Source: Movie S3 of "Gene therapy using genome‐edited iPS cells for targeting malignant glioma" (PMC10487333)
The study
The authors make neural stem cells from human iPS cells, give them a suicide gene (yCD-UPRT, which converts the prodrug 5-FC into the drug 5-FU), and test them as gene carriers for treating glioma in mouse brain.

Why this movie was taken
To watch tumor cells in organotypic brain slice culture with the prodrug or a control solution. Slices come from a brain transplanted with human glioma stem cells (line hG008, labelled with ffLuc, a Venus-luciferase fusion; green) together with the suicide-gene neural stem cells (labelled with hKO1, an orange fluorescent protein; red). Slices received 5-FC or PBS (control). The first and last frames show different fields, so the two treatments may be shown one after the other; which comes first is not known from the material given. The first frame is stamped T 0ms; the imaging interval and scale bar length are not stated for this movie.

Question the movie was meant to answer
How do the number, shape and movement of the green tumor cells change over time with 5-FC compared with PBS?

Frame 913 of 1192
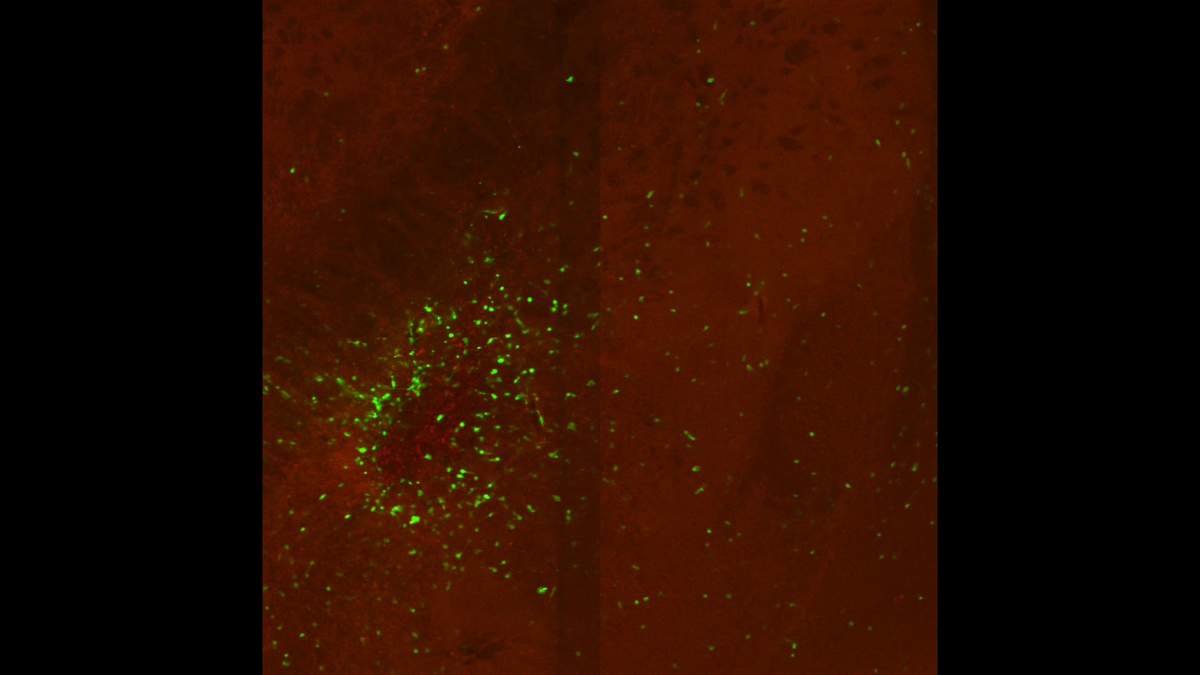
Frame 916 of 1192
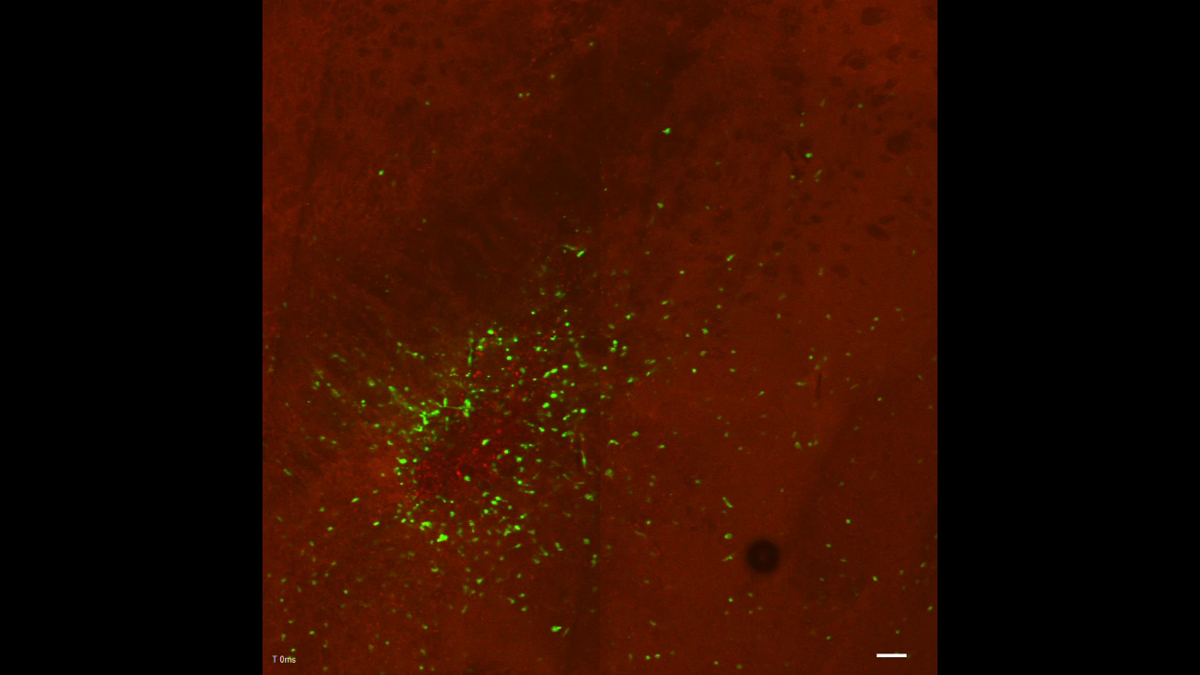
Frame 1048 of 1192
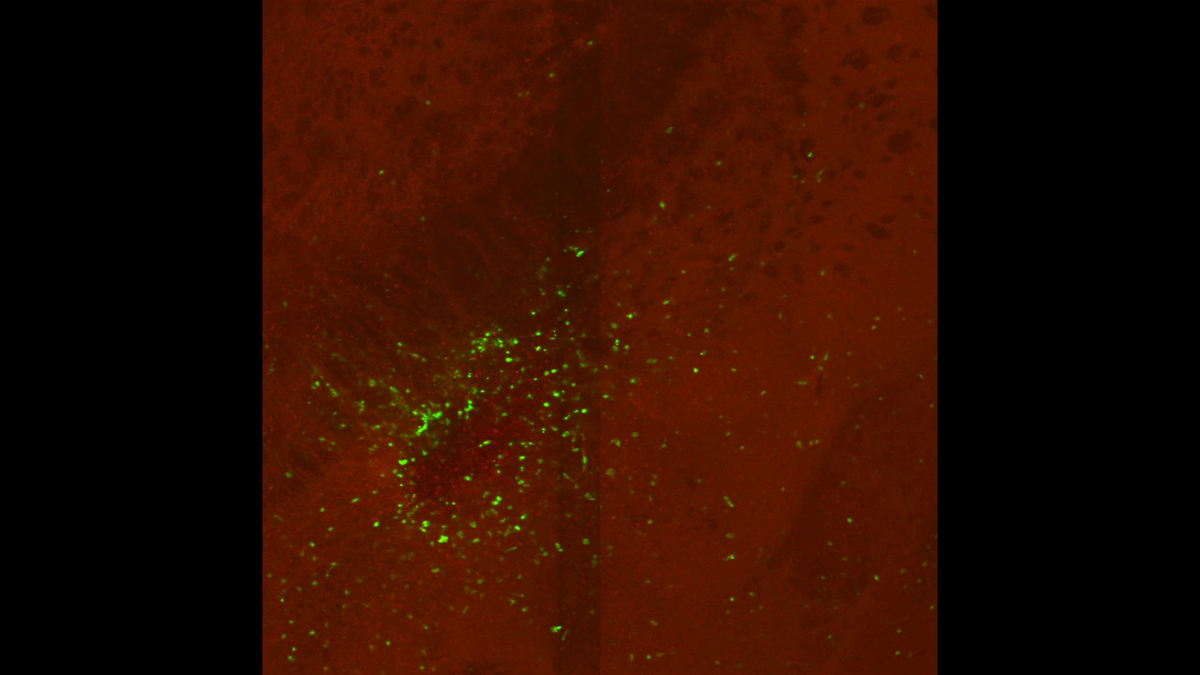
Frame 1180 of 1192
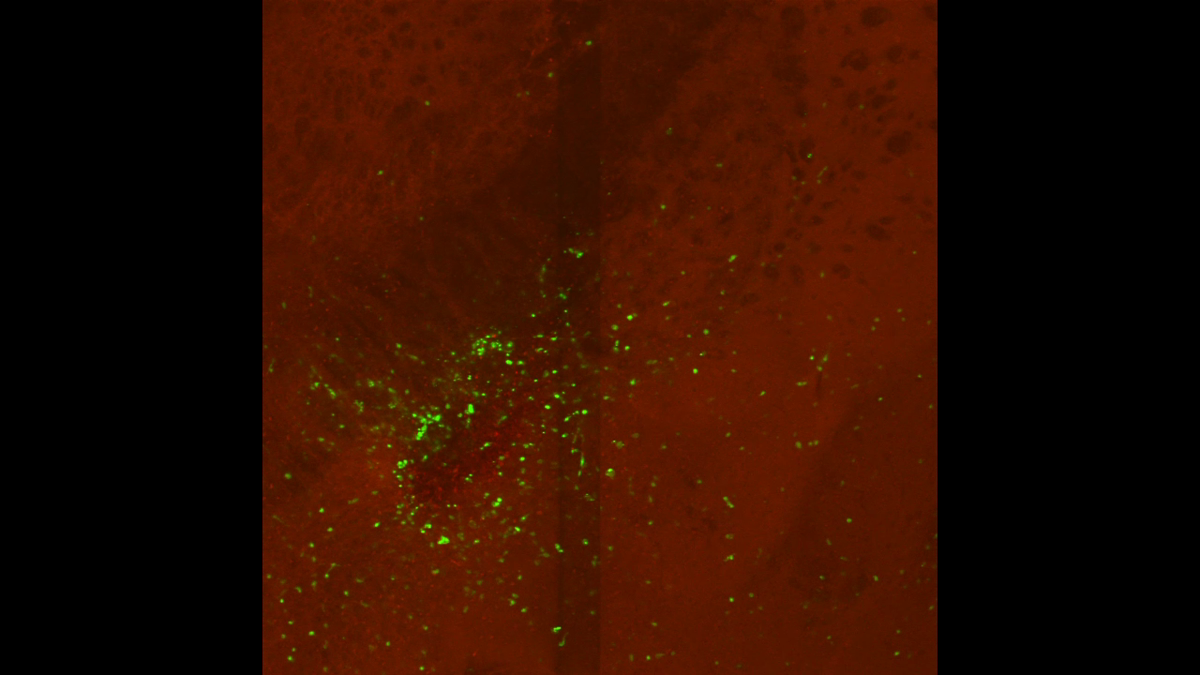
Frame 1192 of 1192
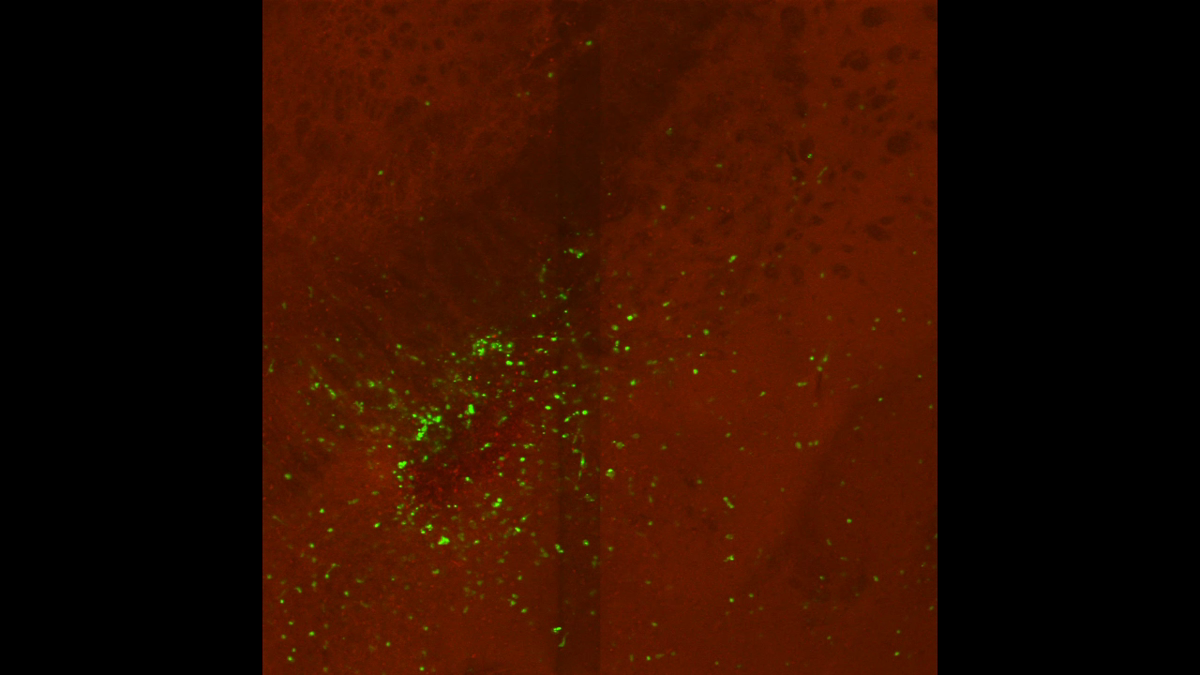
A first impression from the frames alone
Tumor cells stay nearly immobile but keep Venus and their outlines for about 61 h. Seen: the same Venus bodies can be recognised from soon after the reset to the last frame, with little process growth, no clear fragmentation and a level count. The 61 h assumes the control's imaging interval. Known: dead cells with ruptured membranes usually lose soluble fluorescent protein, while 5-FU can arrest cells before killing them. Inference: this may be a durable, non-lytic arrest, or dead cells that retain Venus because host clearance has also failed. An endpoint based on fluorescent cell number would miss either.

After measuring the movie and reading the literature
Tumor cells slowed before the presumed drug step
In the one brain slice labelled as prodrug-treated, most glowing tumor cells stayed nearly still and kept their glow for about 61 hours, but those near the carrier cells had begun to slow about 18-20 hours before the slices were re-mounted, the likeliest moment of prodrug addition, so this movie cannot show that the drug stopped them.

What is missing comes first: the movie gives no drug-addition time, no viability signal and only one treated slice. The cause of the stillness and the life or death of the cells are untested.

The stillness is real. Spots matched for brightness keep an 8-h correlation of 0.94-0.97, against 0.80-0.88 in PBS, and median displacement falls to 0.14-0.30 px per 4.4 h against 0.75-0.98. Of bright bodies at frame 917, 253 of 365 are followed to the end; from 9 h later, 261 of 332 are, with nearly unchanged contrast and area. Frames are not duplicated. The 61 h estimate is supported by Movie S1, the same PBS slice with time stamps. Persistence is not complete: 112 of 365 tracks are lost, 61 long tracks are new, and about a third of final spots have no early match. Processes retract in the first 8 h and one cluster turns granular.

The first clip changes the explanation. Near the carriers, 4-h correlation climbs from 0.59 at 16 h to 0.95 at 34 h, while the PBS near zone stays at 0.75-0.86. Across the whole slice, displacement departs from PBS only from about 27 h; farther from the core both slices settle alike. So slowing began before the reset, most clearly near the carriers.

The reset is probably when the slices were lifted for the medium change: both fields rotate by 9 degrees and most cells match across the cut, and Methods place 5-FC two days after imaging began. This is inference. If 5-FC was present earlier, the slowdown could be the drug.

Evidence also points the other way. After the reset displacement drops further, from 0.35-0.49 to below 0.30 px, and spot contrast stops rising and slowly falls. The drug or fresh medium may have completed the arrest, though focus and field changed too.

The legend says cells began to die 48 h after 5-FC. I see no abrupt change then, only small late drifts and local granularity that could be some death. The Fig S7 image could not be displayed.

The nearest paper opened, PMC5673912, already shows that fluorescence alone can be insufficient for drug testing in glioma explants. What is left is a caution about one slice: its tumor cells were already stalling before the likely treatment. The recorded drug time, a matched slice without 5-FC, and a membrane dye with luciferase at the end would decide it.

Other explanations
1. 5-FC already present during clip 1 (undocumented). For: title card, onset near the carriers, slow course. Against: Methods give Day 49; both slices were re-mounted at about 38 h. About 0.3.
2. Arrest caused essentially by 5-FC at the reset. For: motility falls further and contrast stops rising after it. Against: near-zone correlation had already gone from 0.59 to 0.95. About 0.15.
3. Measurement artefact: rising brightness makes spots look stable. It does contribute early in both slices. Against: steady 0.97-0.99 ceiling, PBS brighter yet less stable, overlays. About 0.05.
State of the still bodies (separate question): living arrested or dead with retained Venus, about even, untested. The legend says cells 'began to die 48 hours after 5-FC'. No abrupt change in motion, count or contrast occurs near frame 1133 (48 h after the reset), but granularity in one cluster and small late drifts (count about 440 to 456, contrast about 34.5 to 32.7) are compatible with some death.

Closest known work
Nearest opened: PMC5673912, drug tests in glioma brain explants; serial fluorescence sufficed for cisplatin, but temozolomide needed caspase-3 and Ki67 staining. Same: fluorescence alone can miss drug state in slices. Left as new: following the same still Venus bodies for about 61 h, and the slowing before the presumed drug step, in one slice.
PMC6503361 (opened): same line, untreated slices imaged 144 h, speed measured at 48-86 h; no drug.
PMC10487333 (source, opened): growth inhibition and death claimed.
PMC6638968 (search result only): ATP-dependent luciferase as suicide-gene readout.
PMC10353338 (search result only): DiI labels dead cells and overestimates growth relative to GFP.

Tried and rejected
Repeated or frozen frames after 916: none. Drift: at most about 3 px, corrected. Plain translation across the splice failed (0.50-0.53) because the field rotated 9 degrees; affine alignment worked. A gap of about 40 h, to reconcile the stated 140 h with about 99 h shown: disfavoured by the 0.94 PBS match, but that test allowed a 5-px local search, so the gap is approximate and the 140 h stays unexplained. Distance-dependent arrest: far cells are at 0.94-0.98 in both slices for most of clip 1, so uninformative. Carrier motion: 4-18 clean red spots per time, 0.79-0.97 after the reset, too few. Whole-field correlation in clip 1 as evidence of early slowing: rejected, PBS rises too. Searches found nothing closer.

